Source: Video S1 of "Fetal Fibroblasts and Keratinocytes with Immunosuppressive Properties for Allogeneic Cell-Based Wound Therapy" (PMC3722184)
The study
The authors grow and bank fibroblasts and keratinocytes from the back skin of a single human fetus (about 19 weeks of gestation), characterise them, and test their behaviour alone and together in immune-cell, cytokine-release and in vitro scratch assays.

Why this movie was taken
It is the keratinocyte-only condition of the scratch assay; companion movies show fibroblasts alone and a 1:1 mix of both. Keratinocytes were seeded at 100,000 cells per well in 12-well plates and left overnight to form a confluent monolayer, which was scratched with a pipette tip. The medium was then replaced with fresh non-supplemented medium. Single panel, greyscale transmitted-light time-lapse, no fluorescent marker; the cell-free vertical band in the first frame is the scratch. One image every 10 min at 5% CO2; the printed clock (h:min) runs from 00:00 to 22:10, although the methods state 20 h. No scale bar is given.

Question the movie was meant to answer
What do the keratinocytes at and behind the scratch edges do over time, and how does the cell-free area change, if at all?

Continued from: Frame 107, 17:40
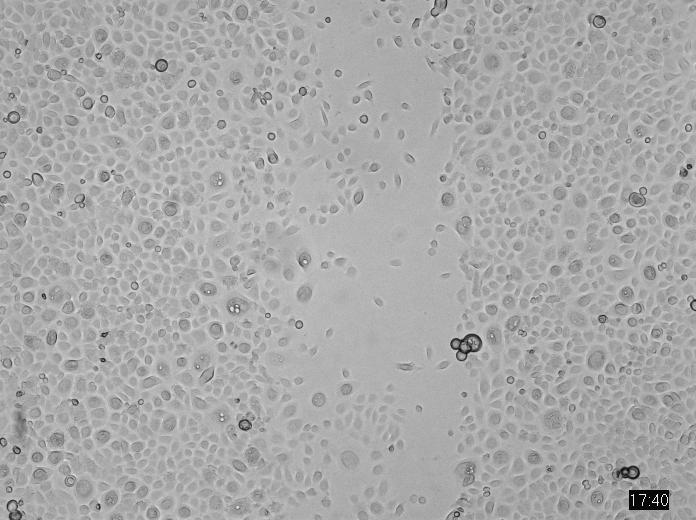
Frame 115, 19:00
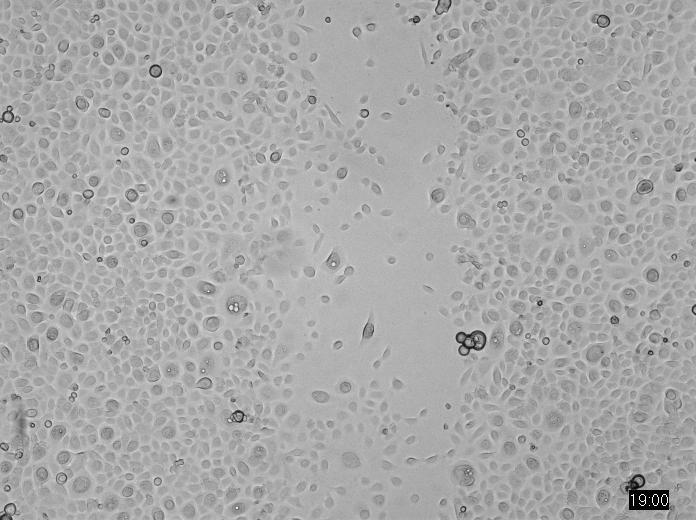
Larger keratinocytes now show that they can migrate too, while on the upper left smaller ones begin to advance together. A big oval cell just off the left margin creeps slowly until about 18:10, then speeds up and covers about a quarter of the original gap's width by 19:00. It moves as a compact body, then tapers into a spindle with a long process, probably reflecting strong actomyosin traction on stable integrin adhesions. Above it, the cell with the bright inclusion crawls steadily inward by about a seventh of the gap, confirming that it had become a crawler. Large size or granularity therefore does not rule out motility.

No cells follow these two travellers. Higher up, however, small cells beyond the left edge draw together into a pointed tongue of close or touching cells, and the edge there has moved in by about a tenth of the gap since 17:40. Cohesion is thus weak rather than absent: where enough cells accumulate, they can pack in behind the earlier scouts. The lower patch likewise holds its place.

In the right sheet, round cells become doublets by 17:50, 18:50 and 19:00, and one divides at the left fringe at 18:00. A small dark body that appears in the right sheet by 18:30 and persists is probably a dying cell. The right margin stays nearly fixed, and the bulky clump stays rounded.

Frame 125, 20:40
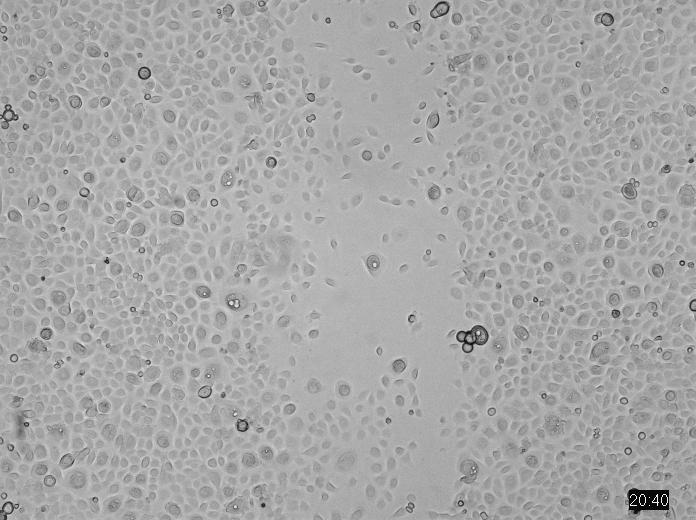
Larger keratinocytes still leave and cross the gap alone, but the two travellers behave differently. The fast spindle slows sharply, alternates between oval and tapered forms, and is round by 20:20, just past mid-gap. It has either entered mitosis or lost traction as its integrin adhesions turned over; only a doublet or re-spreading would tell. The cell with the bright inclusion instead keeps a steady pace, covering about a fifth of the original gap's width, and ends compact near mid-gap. Off the upper right margin, another large oval cell moves in by about a sixth of the width between 19:50 and 20:40, tapering as it goes.

In the right sheet, two round cells become doublets between 19:50 and 20:10, and two more between 20:20 and 20:40, so division remains brisk without supplements. One lies against a large, sharply outlined cell that does not divide. Cells in and beside the gap divide too: at 19:40 and 20:30 in the upper half, and at 20:20 and 20:40 near the lower left and lower right edges.

Migration now takes two forms. Upper and mid-gap cells are still scattered singles, but the tongue off the upper left edge thickens until about 20:00, and the lower patch keeps its closely spaced cells. The left edge thus gains ground slowly and unevenly, the right hardly at all, and the bulky clump stays rounded.

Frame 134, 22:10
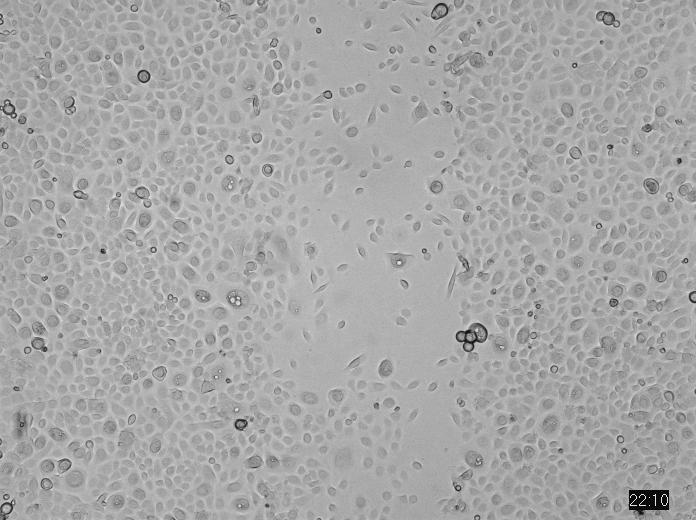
The keratinocytes end the movie still dividing and crawling, with the gap partly filled but open. The large round cell just past mid-gap elongates by about 21:20 and returns to a single oval without dividing, favouring transient loss of traction over mitosis. The cell with the bright inclusion advances until about 21:20, then stalls and spreads into a broad triangle, probably as lamellipodia pull in competing directions. Off the upper right margin, another large cell also flattens into a tailed triangle. Lower on the right border, a spindle lengthens along the edge rather than invading.

In the right sheet, round cells become doublets at 21:20 and 21:40, each flattening within about 20 minutes. A cell in the lower patch rounds at 21:40 and is a pair by 22:00, so that patch is still growing from within.

More small cells occupy the formerly sparse mid-gap. Over 22 hours the left edge has advanced by a fifth to a quarter of the original gap, most in its upper part, and the lower patch now joins it and spans much of the gap; the right edge has advanced by about a tenth. Motility and division were evidently not limiting; cohesion and shared direction probably were. Low medium calcium could contribute, since human keratinocytes do not form desmosomes in it (PMC6259015) and keratinocyte sheets in low calcium keep their speed but lose ordered movement (PMC6131553). The calcium here is not given.

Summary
Keratinocytes normally close wounds by pulling on matrix through integrins while cadherin and desmosome junctions keep them moving together. Here they crawled and divided, mostly with little of that cohesion. At 00:00 the gap was almost empty, and cells behind the margins were soon dividing and shuffling (by 01:00). Single cells left both edges from about 01:00-02:00, and by 05:10 they were scattered across the gap, passing one another without lasting attachment. In the upper and middle gap they stretched, released, rounded and turned, so regions emptied by 10:00 were reoccupied by 11:30. Division added cells inside the gap throughout, in at least 20 clear cases between 07:00 and 22:00, without added supplements. Some order appeared later: from about 12:50 small cells in the lower gap formed a loose patch that kept its place, and by 19:00 a tongue of closely packed cells pushed out from the upper left edge. Large cells also divided (about 16:40-17:40) and crossed the gap (18:10-19:00). Over 22 hours the left edge crept in by a fifth to a quarter of the original gap and the right by about a tenth. Weak cohesion and poor shared direction probably limited closure.

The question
The movie answers it clearly for this field, but only partly for fetal keratinocytes in general. Edge cells mostly detach and crawl individually, with frequent reversals, while cells behind them rearrange, divide and occasionally die. The cell-free area falls steadily but does not close. Measured by image texture, the share of the original gap without cells is about 98% at 00:00, 81% at 05:10, 73% at 10:00, 63% at 16:40 and 56% at 22:10. Cell halos are included, so true coverage is somewhat lower. Dispersal, division within the gap and slow advance of the left sheet all contribute, in proportions I cannot separate. In the companion 1:1 field with fibroblasts, the same measure ends only slightly lower, at about 48%, and fibroblasts alone leave about 83% of a scratch twice as wide. With one unlabelled field per condition and no supplemented control, these movies cannot show why closure fails or whether fibroblasts help.

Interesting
First, colliding keratinocytes touch and part in the open gap (05:10-08:40), yet cells in the crowded lower patch hold their neighbours and, around 14:50-19:40, shift only about a quarter as far per hour as those in the upper gap. Contacts may need density or time to mature, or crowding alone may slow the cells. I am confident of the difference but not of the cause. Low calcium is one candidate: human keratinocytes do not form desmosomes in it (PMC6259015), and in EGF-stimulated keratinocyte sheets it reduces ordered movement without slowing the cells (PMC6131553). Exchanging neighbours is not in itself failure, since basal keratinocytes in mouse scratch wounds also move independently within an advancing sheet (PMC7723264). Measuring calcium, raising it, and imaging E-cadherin and desmoplakin would test this.

Second, some large, vacuolated or granular cells, which looked differentiating or stressed, divide or migrate; one vacuolated cell produced two vacuolated daughters. Size may therefore be a poor sign of differentiation in fetal cells. I am fairly sure of the behaviours but unsure of cell state. Single-cell tracking with EdU, DNA content, and keratin 14, keratin 10 and involucrin staining would help.

Third, the left margin advances about twice as far as the right and sheds a deeper fringe (compare 00:00 with 22:10). This could reflect local density, cell composition or tip damage to the matrix. The asymmetry is clear here, but it may be chance. Replicate wounds, density maps, matrix staining and removable-barrier gaps would distinguish these.

